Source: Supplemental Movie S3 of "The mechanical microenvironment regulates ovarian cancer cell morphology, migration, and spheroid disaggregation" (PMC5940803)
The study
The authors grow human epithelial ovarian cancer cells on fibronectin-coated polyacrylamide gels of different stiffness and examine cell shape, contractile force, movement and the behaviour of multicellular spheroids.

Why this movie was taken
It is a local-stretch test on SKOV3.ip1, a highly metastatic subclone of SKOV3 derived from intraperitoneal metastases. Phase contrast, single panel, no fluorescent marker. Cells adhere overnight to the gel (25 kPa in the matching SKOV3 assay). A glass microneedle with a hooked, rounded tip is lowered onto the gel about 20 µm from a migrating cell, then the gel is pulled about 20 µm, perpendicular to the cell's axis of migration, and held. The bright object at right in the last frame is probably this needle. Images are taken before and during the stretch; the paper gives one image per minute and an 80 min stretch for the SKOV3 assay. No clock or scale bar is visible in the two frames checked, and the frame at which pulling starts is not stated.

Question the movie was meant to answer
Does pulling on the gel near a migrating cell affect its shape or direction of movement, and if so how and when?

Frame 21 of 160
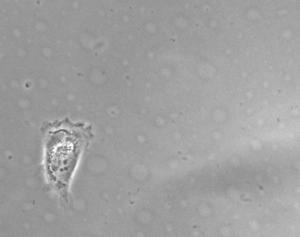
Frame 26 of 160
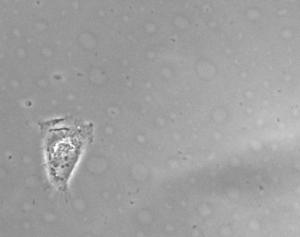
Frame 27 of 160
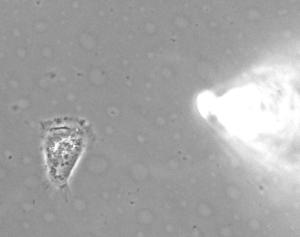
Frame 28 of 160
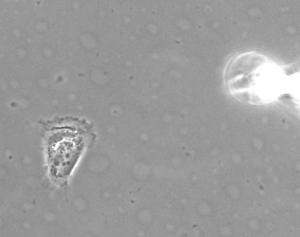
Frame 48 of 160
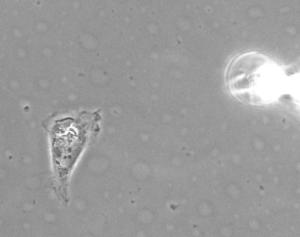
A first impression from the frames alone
The first clear departure from pre-stretch behaviour is at the rear: a shortening tail re-extends. Seen: before the pull the tail shortens fairly steadily (frames 1-28). From about frame 32 it puts out small ruffled processes and then lengthens backward into a taper by frames 48-60. The needle-side front corner becomes a distinct spreading lobe only from about frame 38, and that corner had already led before the stretch. So the earliest non-baseline change is far from the corner thought to be loaded. Established: tension can strengthen integrin adhesions, and rear RhoA/myosin activity normally suppresses protrusion. Inference: the pull may first weaken rear inhibition or reinforce rear adhesions, halting the nucleus, before any front is chosen. Medium disturbance during needle placement could do the same.

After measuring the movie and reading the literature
Cancer cell's tail regrows after nearby gel pull
In one ovarian cancer cell, the shrinking tail began to grow back within a few minutes of a nearby pull on the gel, but it did so again later with no new pull, so this may be ordinary stop-and-go crawling.

What is missing comes first: no unstretched or needle-touch-only cell was filmed for this assay's movies, so whether the pull causes the change cannot be tested here.

What is seen, in one SKOV3.ip1 cell: the tail shortens at about 1 px per frame until the gel is pulled between frames 27 and 28. The tail then reverses, with a fitted turn at frame 28 (interval about 24.5-31.5). Small processes appear at frames 29-36 and a dense taper by 48-60. The tail moves back 11-20 px, or 16-22 px measured from a nucleolus, while the gel beneath moved under 1 px. Some of this is re-occupation of old retraction fibres, and the thick cell body only stops; it does not extend.

Two parts of the reader's account do not hold. The nucleus keeps going to about frame 35.5, so it is not halted with the tail. And the needle-side lobe, already growing before the pull, accelerates at about frame 31 with an interval overlapping the tail's turn, so 'rear first' is unresolved.

Against a causal pull: the tail recoils at frames 60-62 and regrows from about frame 65, with the gel held. Two onsets in the movie put 9% of frames within 3 frames of one, so landing near the pull is weak evidence. Against the ordinary-cycle view: the second regrowth is about half the first relative to the nucleolus, partly whole-cell movement, and happens in a gel that is still stretched. Published cycles of about 45 min in MDA-MB-231 cells fit the spacing.

The only other stretch movie, S2, shows no tail regrowth. Its rear does stop advancing 4-9 min after the pull and drifts back about 7 px, while the nucleus continues and the needle-side front expands from about the same time. So: rear stall in 2 of 2 cells, regrowth in 1 of 2.

The paper measures only turning. Its Fig 11H stills show the long tail at 20'-30'; by eye the -10' and 0' stills appear swapped, which hides the regrowth. Raised membrane tension is known to halt rear retraction but also to activate Rho; no marker here tests either.

Conclusion: a real event, most likely ordinary stop-and-go crawling, with a pull-triggered rear arrest still possible. The deciding test is tail behaviour in unstretched and sham-touched cells aligned to a sham pull.

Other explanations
1. Pull-triggered rear arrest and re-spreading, about 33%. For: tail break at frame 28 (24.5-31.5); rear stall after the pull in 2 of 2 stretched cells; first event larger than the second. Against: regrowth in only 1 of 2; the S2 stall is 4-9 min late and its left rear prong and fork differ in timing; recurrence with no new pull; nucleus not halted with the tail. Mechanism (adhesion strengthening, less RhoA at the rear) untested.
2. Secondary to the needle-side front taking over, about 12%. For: lobe acceleration at frame 31 overlaps the tail break; in S2 right front (15) and fork (15.5) break together. Against: tail estimate is slightly earlier; S2 right-front interval is wide (15-28).
3. Needle touch or medium disturbance, about 5%. For: debris arrives near the cell at frames 26-37. Against: no contact seen; not separable here.
4. Passive gel shift or tracking artefact as the whole effect: rejected; under 1 px against 11-20 px, and present relative to the nucleolus.

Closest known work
Nearest: PMC7380942 (opened, passages): MDA-MB-231 cells have a movement cycle of about 45 min, with a Rho/Rac wave reaching the rear before tail retraction. Same: recurrent tail cycle of similar length. Differs: no stretch; rear regrowth not measured in the passages read.
PMC6863396 (opened, passages): raised membrane tension halts rear retraction in 3D matrix; rear retraction studied in durotaxis. Differs: osmotic shock, no local pull, no turning.
PMC13279283 (opened, passages): raised membrane tension activates Rho in HL-60 cells, which speaks against simple loss of rear Rho.
PMC8637444, PMC3954768 (opened, keyword passages): durotaxis; no needle pull with tail dynamics in those passages.
PMC10881163 (abstract only): abrupt, irregular fibroblast tail retraction.
Left as new: only the timing of tail regrowth after a local sideways gel pull, in 1 cell.

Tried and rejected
Passive gel shift: rejected. Whole-cell movement as the full explanation: rejected for the first event, partly true for the second. Lowest-threshold tip trace dropped: it latched onto a static background spot. Right-edge and pull-axis traces not used for order: debris contaminates frames 31-39. First shift script failed, rewritten. S2 debris marker track lost lock, replaced by direct minimum finding. S1 as control: unusable. 'Nucleus halts with the tail': rejected. My earlier statement that the second regrowth is of similar size: withdrawn.

